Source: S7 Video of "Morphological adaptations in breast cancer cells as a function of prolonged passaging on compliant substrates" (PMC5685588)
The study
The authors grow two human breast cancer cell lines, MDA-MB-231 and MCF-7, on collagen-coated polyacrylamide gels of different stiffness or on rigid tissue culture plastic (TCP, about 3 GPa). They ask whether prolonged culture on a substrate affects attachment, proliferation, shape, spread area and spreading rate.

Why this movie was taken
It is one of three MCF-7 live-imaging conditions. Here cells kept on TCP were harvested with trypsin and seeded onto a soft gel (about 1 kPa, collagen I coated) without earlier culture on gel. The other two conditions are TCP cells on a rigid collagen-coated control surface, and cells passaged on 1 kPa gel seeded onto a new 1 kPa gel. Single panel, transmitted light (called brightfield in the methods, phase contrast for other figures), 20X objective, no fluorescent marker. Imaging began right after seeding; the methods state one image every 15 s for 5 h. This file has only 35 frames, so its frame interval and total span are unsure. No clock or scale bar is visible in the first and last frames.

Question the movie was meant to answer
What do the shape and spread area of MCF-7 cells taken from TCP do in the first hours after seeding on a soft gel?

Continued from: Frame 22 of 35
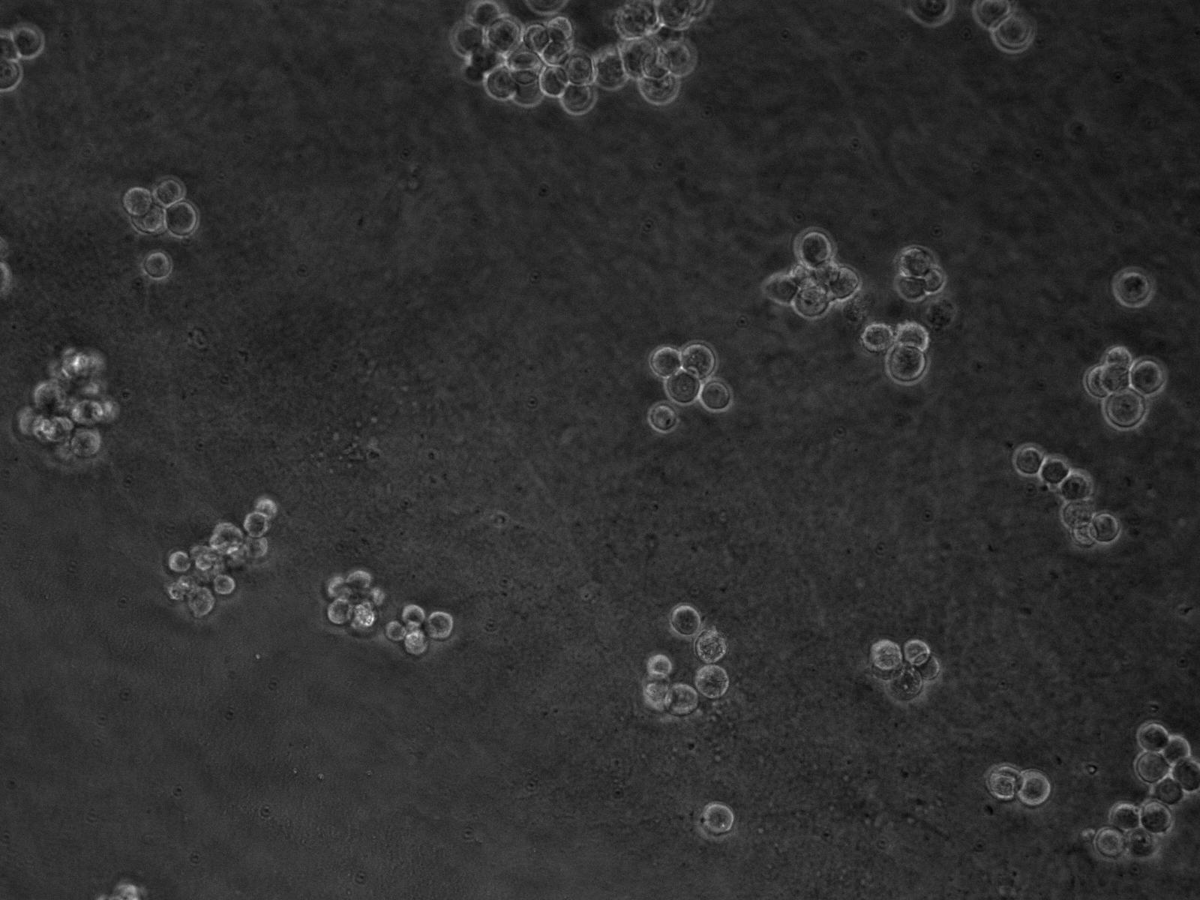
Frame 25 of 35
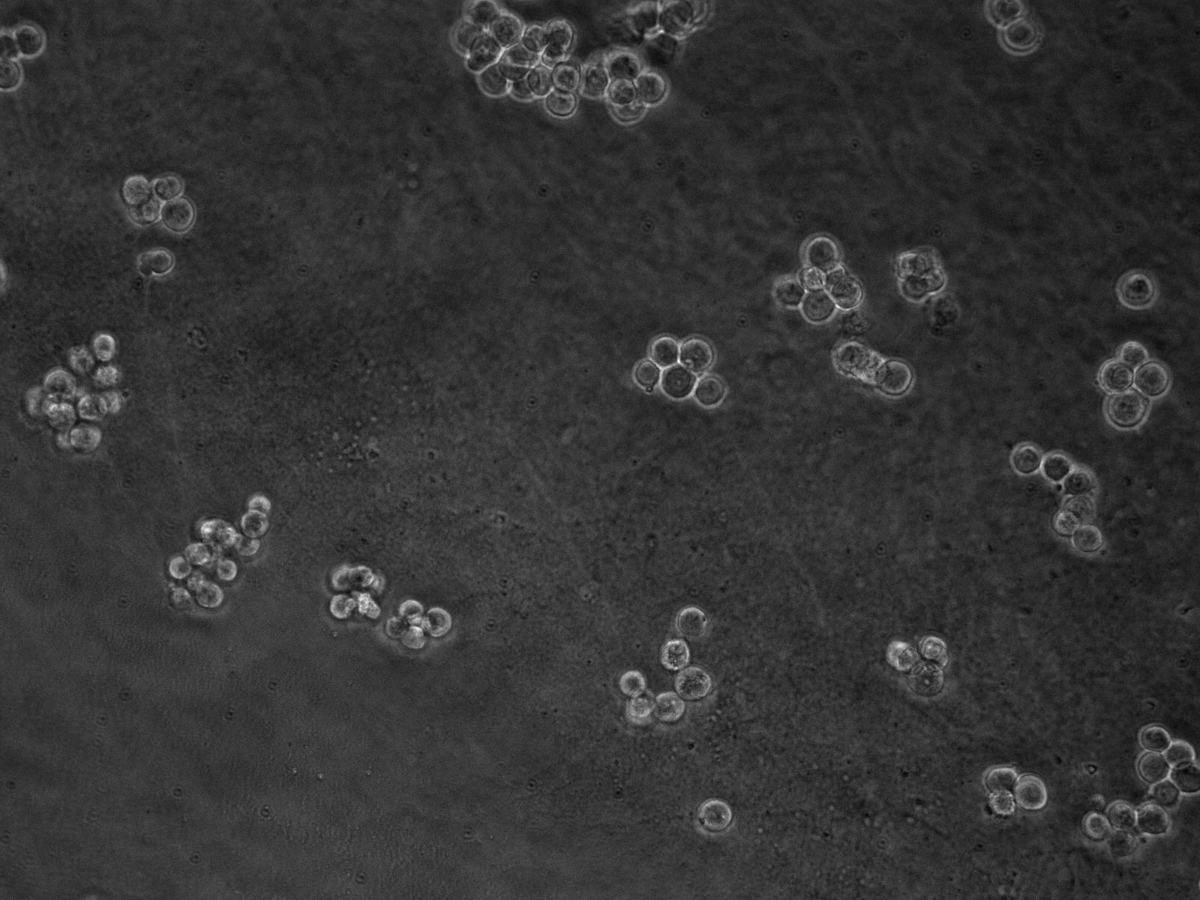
The MCF-7 cells still remodel their contacts with each other rather than spreading on the gel, but one group now holds together better. The central cell that had separated is back against its neighbours by the next frame, and all five then keep straight shared borders. This is the best case so far for early E-cadherin adhesion. The returning cell also carries a small knob that persists, probably a bleb.

Elsewhere links remain loose. The lower-central arc loses its top cell, then touches it again, while the beaded trio pivots until two members overlap. The lower-right pair now shows three cells, one probably hidden beneath another before. The stray upper-left cell turns oval, then looks two-lobed; a large bleb, a rotating doublet or division are all possible.

The pointed cell I considered a possible first protrusion is round again, so neighbour deformation or tilt is likelier. Lone cells remain round without lamellae, suggesting that cell–gel traction is still too weak to overcome cortical tension.

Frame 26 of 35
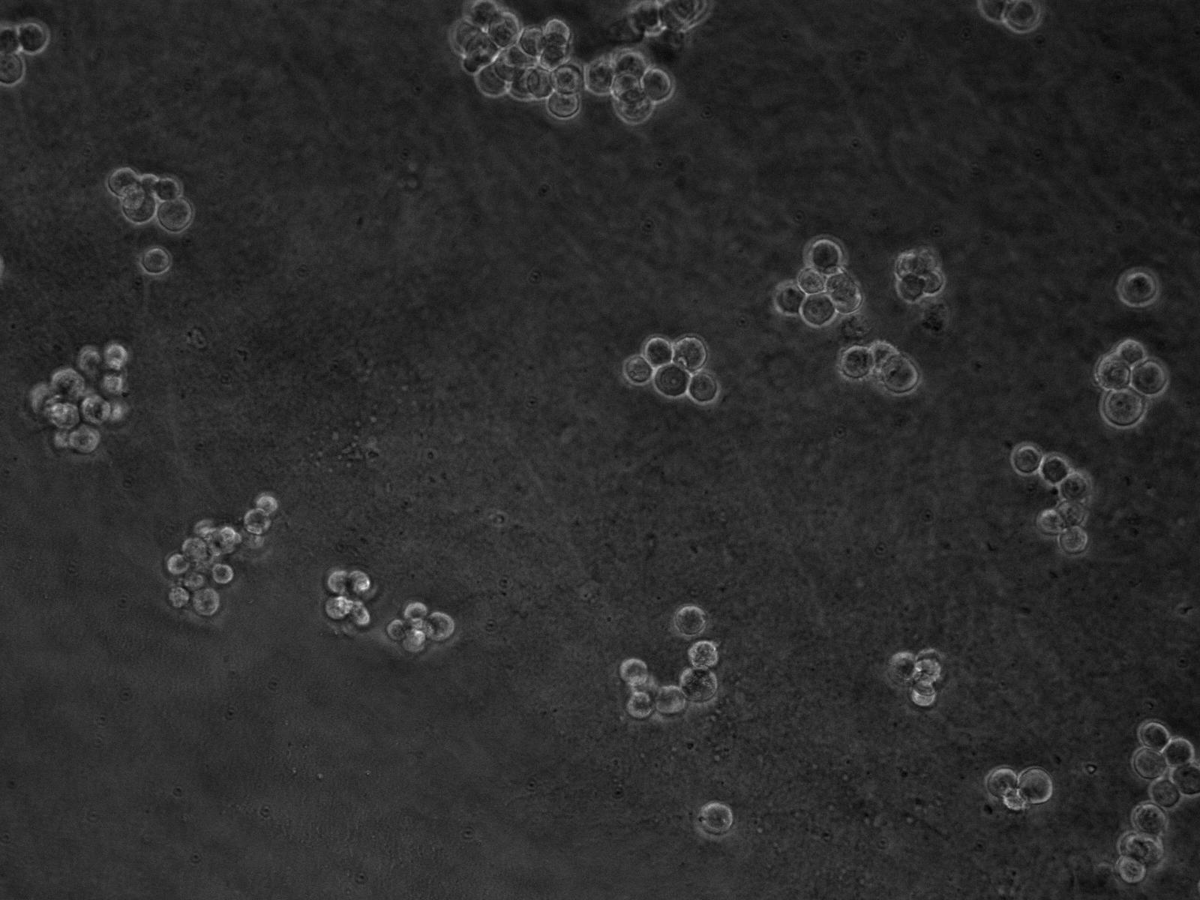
The MCF-7 cells are still turning about one another rather than anchoring to the gel. The loose chain at lower right swings from lying sideways to hanging beneath its neighbouring aggregate, while the beaded trio tumbles until its members overlap differently. In the lower-central arc, a beaded cell pivots around its larger neighbour without losing contact. Such turning suggests that cell–cell links outlast any hold on collagen, and passive rocking by fluid could drive it without active migration.

The stray upper-left cell is a single round body again, which argues against division. A retracted bleb, or a doublet now seen end-on, remains possible. The central five keep their broad borders while the outer cells shift slightly, supporting early E-cadherin adhesion there; the knob is no longer distinct at the edge, so it may have retracted or turned out of view.

Lone cells stay round with no lamella, so integrin-supported spreading is still not apparent.

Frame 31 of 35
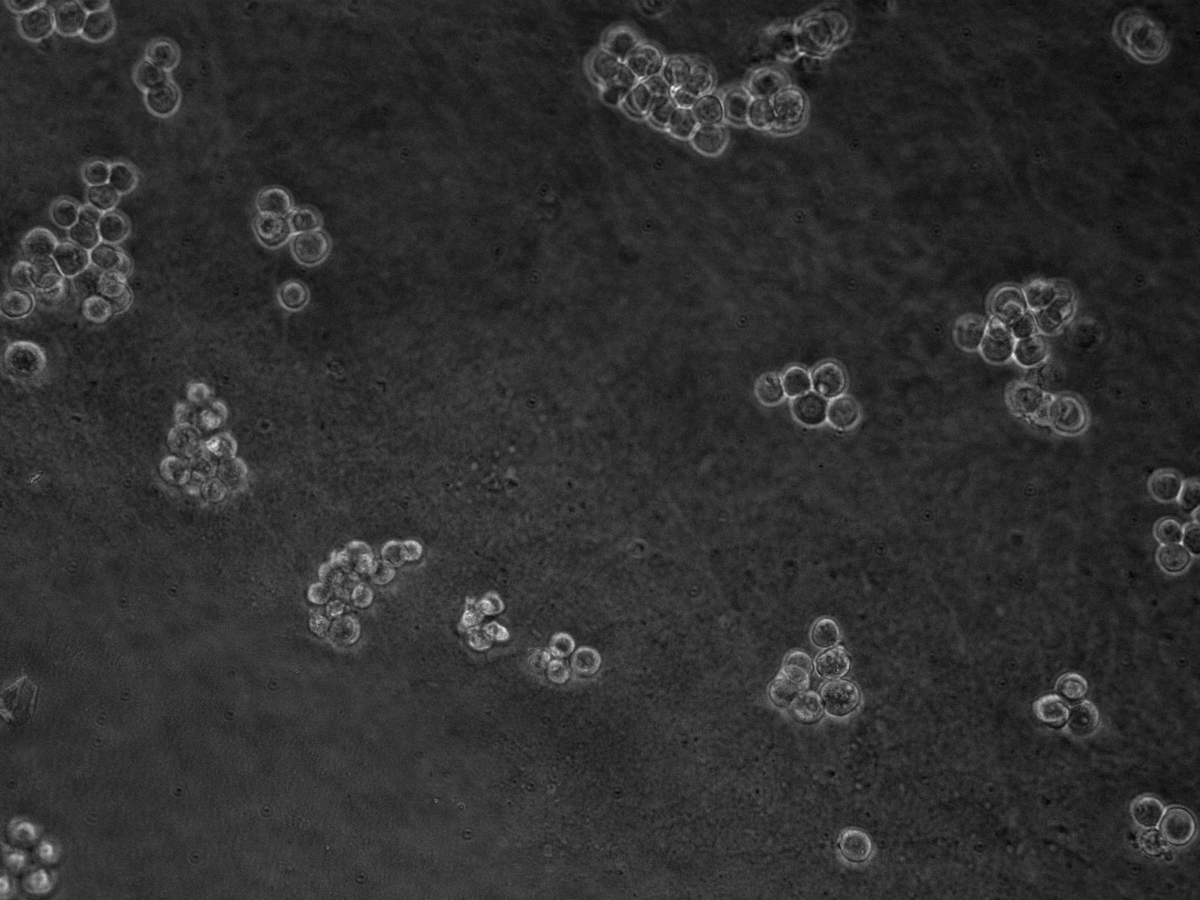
The MCF-7 cells are still building aggregates by collision and folding, with little sign of gripping the gel. The upper-central cluster slides to its compact neighbour over the last few frames and touches it by the end, with no lamella leading the way, so rolling or fluid probably brings them together. The lower-central arc folds early into a compact group, which reopens slightly and keeps rearranging. Its top cell again lies against the beaded member, whose persistent rough margin still suits blebbing.

The central five are the steadiest group: the inner members keep their order and broad borders, which supports E-cadherin adhesion there. Their outer end cell is looser. It swings off the large middle member and ends up touching only the cell next to it, so that link behaves as a hinge. A small body remains visible against this end cell, so the knob I thought might have retracted more probably turned inward. The beaded trio tumbles and its members overlap again, but a rough fringe persists along its edge, so its probable blebbing has not clearly subsided.

The large final displacement is shared field movement and brings a new aggregate into view. Lone cells remain round, with no visible spreading.

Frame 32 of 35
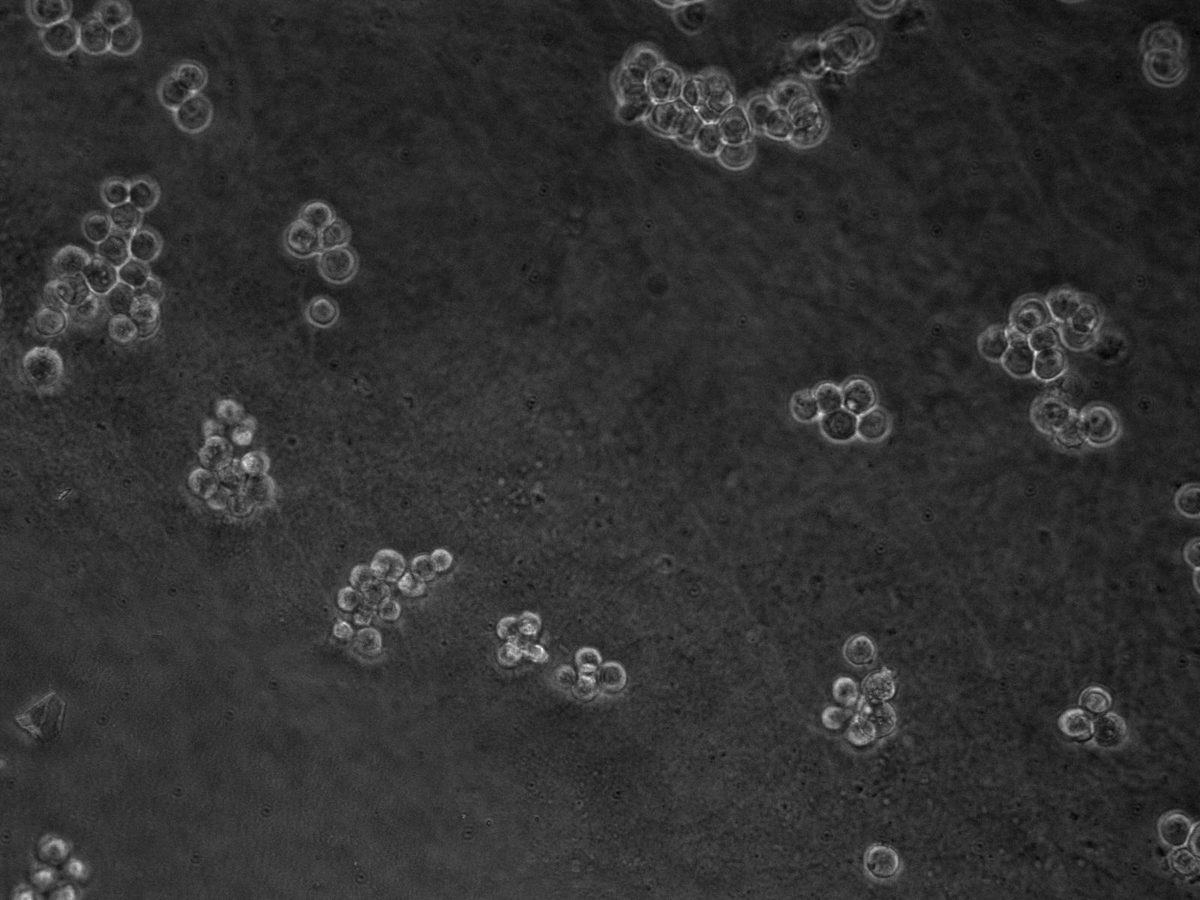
The MCF-7 cells are still adjusting weak contacts with one another rather than engaging the gel. The lower-central group turns over fastest: it moves further than the shared field shift, its members open around a gap, and the top cell, which had touched the beaded member, now sits apart. That beaded cell now carries a jagged margin with small projections. They resemble blebs or harvest damage more than a lamella, since no flat sheet extends from them.

Smaller turns occur elsewhere. The top cell of the upper-left foursome slides sideways over its neighbour, and an overlapping pair at the far upper right resolves into two stacked cells, consistent with loosely held spheres rolling or tilting.

The central five again keep their order, and the left-hand aggregate retains straight, polygonal borders, so early E-cadherin adhesion is plausible there too, although crowding could also flatten contacts. Lone cells remain round, giving no sign of integrin-supported spreading.

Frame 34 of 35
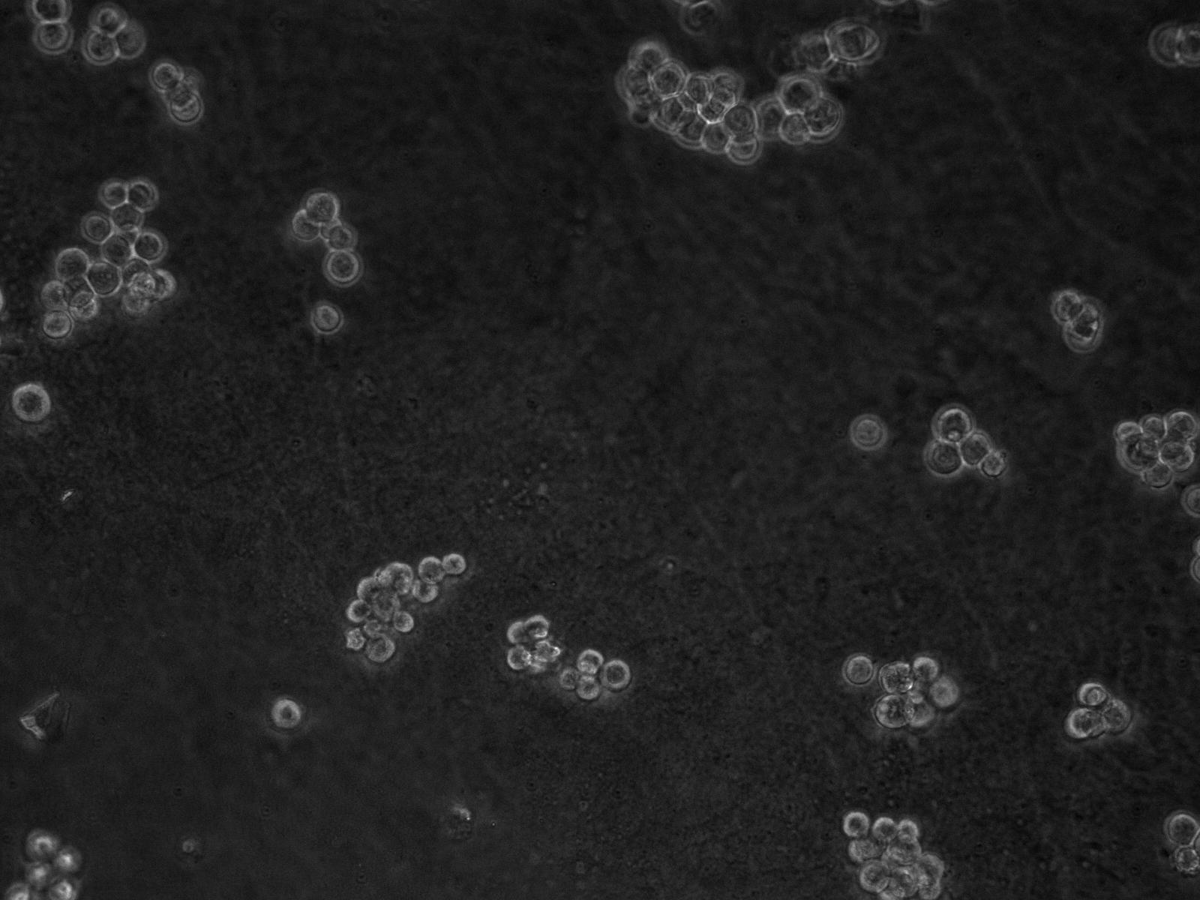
The MCF-7 population has just shown that anchorage differs from cell to cell: some cells are swept away in one step while cells they had been touching stay put. The gel itself does not shift. Most of the upper cluster goes, along with the beaded trio beneath it, but the three cells of its compact neighbour remain in place with the same shape. The central five also break. Their pale outer member stays within about a third of a cell diameter of its old position, while four cells, recognisable by a bright inclusion and a small end cell with a dark knob, now lie several diameters away in a new orientation.

At both sites, then, a cell–cell link gave way before the remaining cells' hold on the gel. The four that left together kept broad borders, so links within them are stronger, perhaps through E-cadherin. The dozen-cell clump on the left has gone, and a similar aggregate now lies near the lower edge, at the spot where a lone cell had rested; whether it is the same clump cannot be traced. Fluid lifting poorly anchored cells is likelier than crawling. The image also darkens at this step, so the dish may have been disturbed or time lost.

The upper-left chain splits into a pair and a trio. The lower-central group briefly recaptures its top cell, then reopens with a round cell beside it. Lone cells show no lamella.

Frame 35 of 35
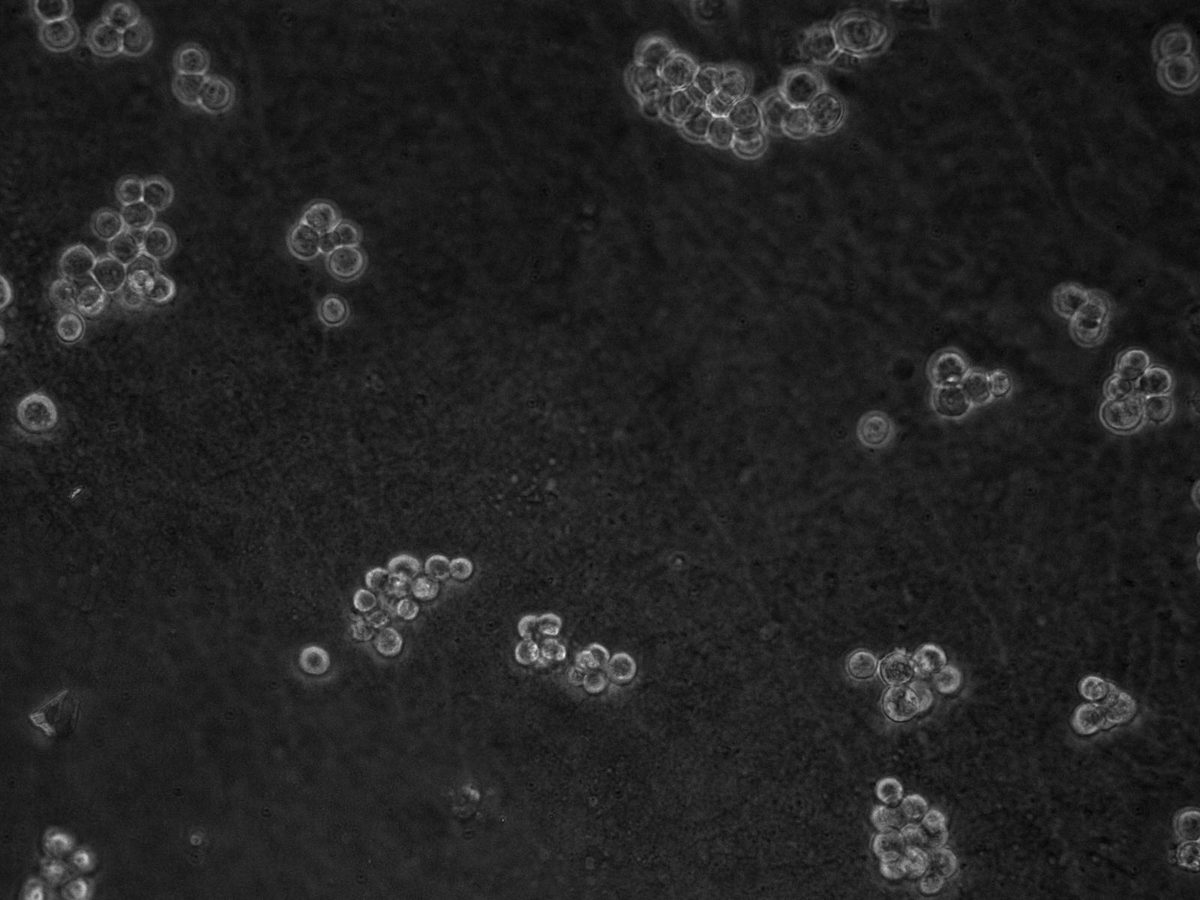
The MCF-7 cells end the recording still rounded and unevenly held by the gel, with some aggregates moving as units. The central foursome and the cluster to its right shift in the same general direction, the foursome by nearly two cell diameters, and the cluster also turns. The single cell that broke from the foursome moves only with the field, as does the trio left behind by the upper cluster, so both still look anchored, or at least undisturbed. Fluid or rolling is likelier than crawling for the movers, as none shows a lamella. A lone cell at lower left also travels between one and two diameters and stays round.

The foursome keeps its broad contacts while moving, so its internal links have now held through two displacements, which fits E-cadherin adhesion among those members. Looser groups still pivot: the upper-left foursome folds into a compact rhombus, and the lower-right single now touches the rough-edged cell, whose small projections persist, probably as blebs.

Over these frames, plastic-conditioned cells associate with each other but show no clear increase in spread area on soft collagen. The uncertain time span leaves later spreading open, and attachment strength was not measured.

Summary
MCF-7 cells can hold to each other through E-cadherin and to collagen through integrins; spreading requires integrin adhesions to support a lamella against cortical tension. Real times are unknown, so I use frame numbers.

At frame 1 the trypsinised cells were round, mostly already in pairs, chains or clumps; one group of four already had straight shared borders and a few cells had beaded margins. Through frames 2–12 loose cells and clumps drifted, met and sometimes parted, without lamellae. By frame 17 a clump had joined the central pair. Chains folded and reopened through frames 17–22, suggesting narrow, flexible contacts. From frame 23 a central five-cell group kept straight borders among its inner members, the best evidence for E-cadherin junctions, although nothing labels the protein. Between frames 33 and 34 several groups were displaced while the gel stayed still: four of the five left and the fifth stayed, and a trio stayed while the cluster touching it went. Anchorage is therefore uneven. At frame 35 cells and aggregates were still rounded. Large field shifts and refocusing mean that aggregate growth across the whole population cannot be measured.

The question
MCF-7 cells taken from plastic stay round on the soft gel, with no clear gain in spread area. One lone cell can be followed from frame 1 to frame 33: it stays round, and its diameter at frame 33 is within about 5% of that at frame 1. The one pointed cell at frame 22, a possible protrusion, was round again by frame 23. Changes in apparent disc size elsewhere track focus, and overlap hides outlines inside clumps.

The companion movies help. MCF-7 cells moved from plastic to a rigid surface include several that flatten; one becomes polygonal and roughly doubles its projected area by frame 24 of 55. Gel-passaged cells on a new 1 kPa gel stay round and clumped through 74 frames. This favours gel softness over general harvest damage or plastic history as the reason for rounding. The movie still answers only partly: the frame intervals are uncertain, the rigid-surface cells are sparse rather than clumped, most areas were not measured, and later spreading remains possible.

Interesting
1. Cell–cell and cell–gel grips are close in strength. Chains pivot and aggregates move as units (frames 17–35), yet at frame 34 two groups tore between cells while the remaining cells held their place. Confidence is moderate, since the force was not measured and a resting cell may just have escaped the flow. Test: seed single cells with and without E-cadherin blocking or low calcium, then measure area and detachment under controlled flow.

2. Some contacts may be stronger than others. Four of the central five stayed together through two displacements (frames 33–35), with broad borders. Confidence is low to moderate, since crowding also flattens borders and straight borders were already present at frame 1, so they may be leftovers from the monolayer rather than new junctions. Test: image tagged E-cadherin and actin, and pull doublets apart with micropipettes.

3. A few cells carry beaded or jagged margins, at frame 1 and again over frames 17–35. These could be blebs from high contractility, or from injury by harvesting. Confidence is moderate for blebbing and low for its cause. Test: add a viability dye and annexin V, inhibit ROCK or myosin, and compare enzyme-free harvest.

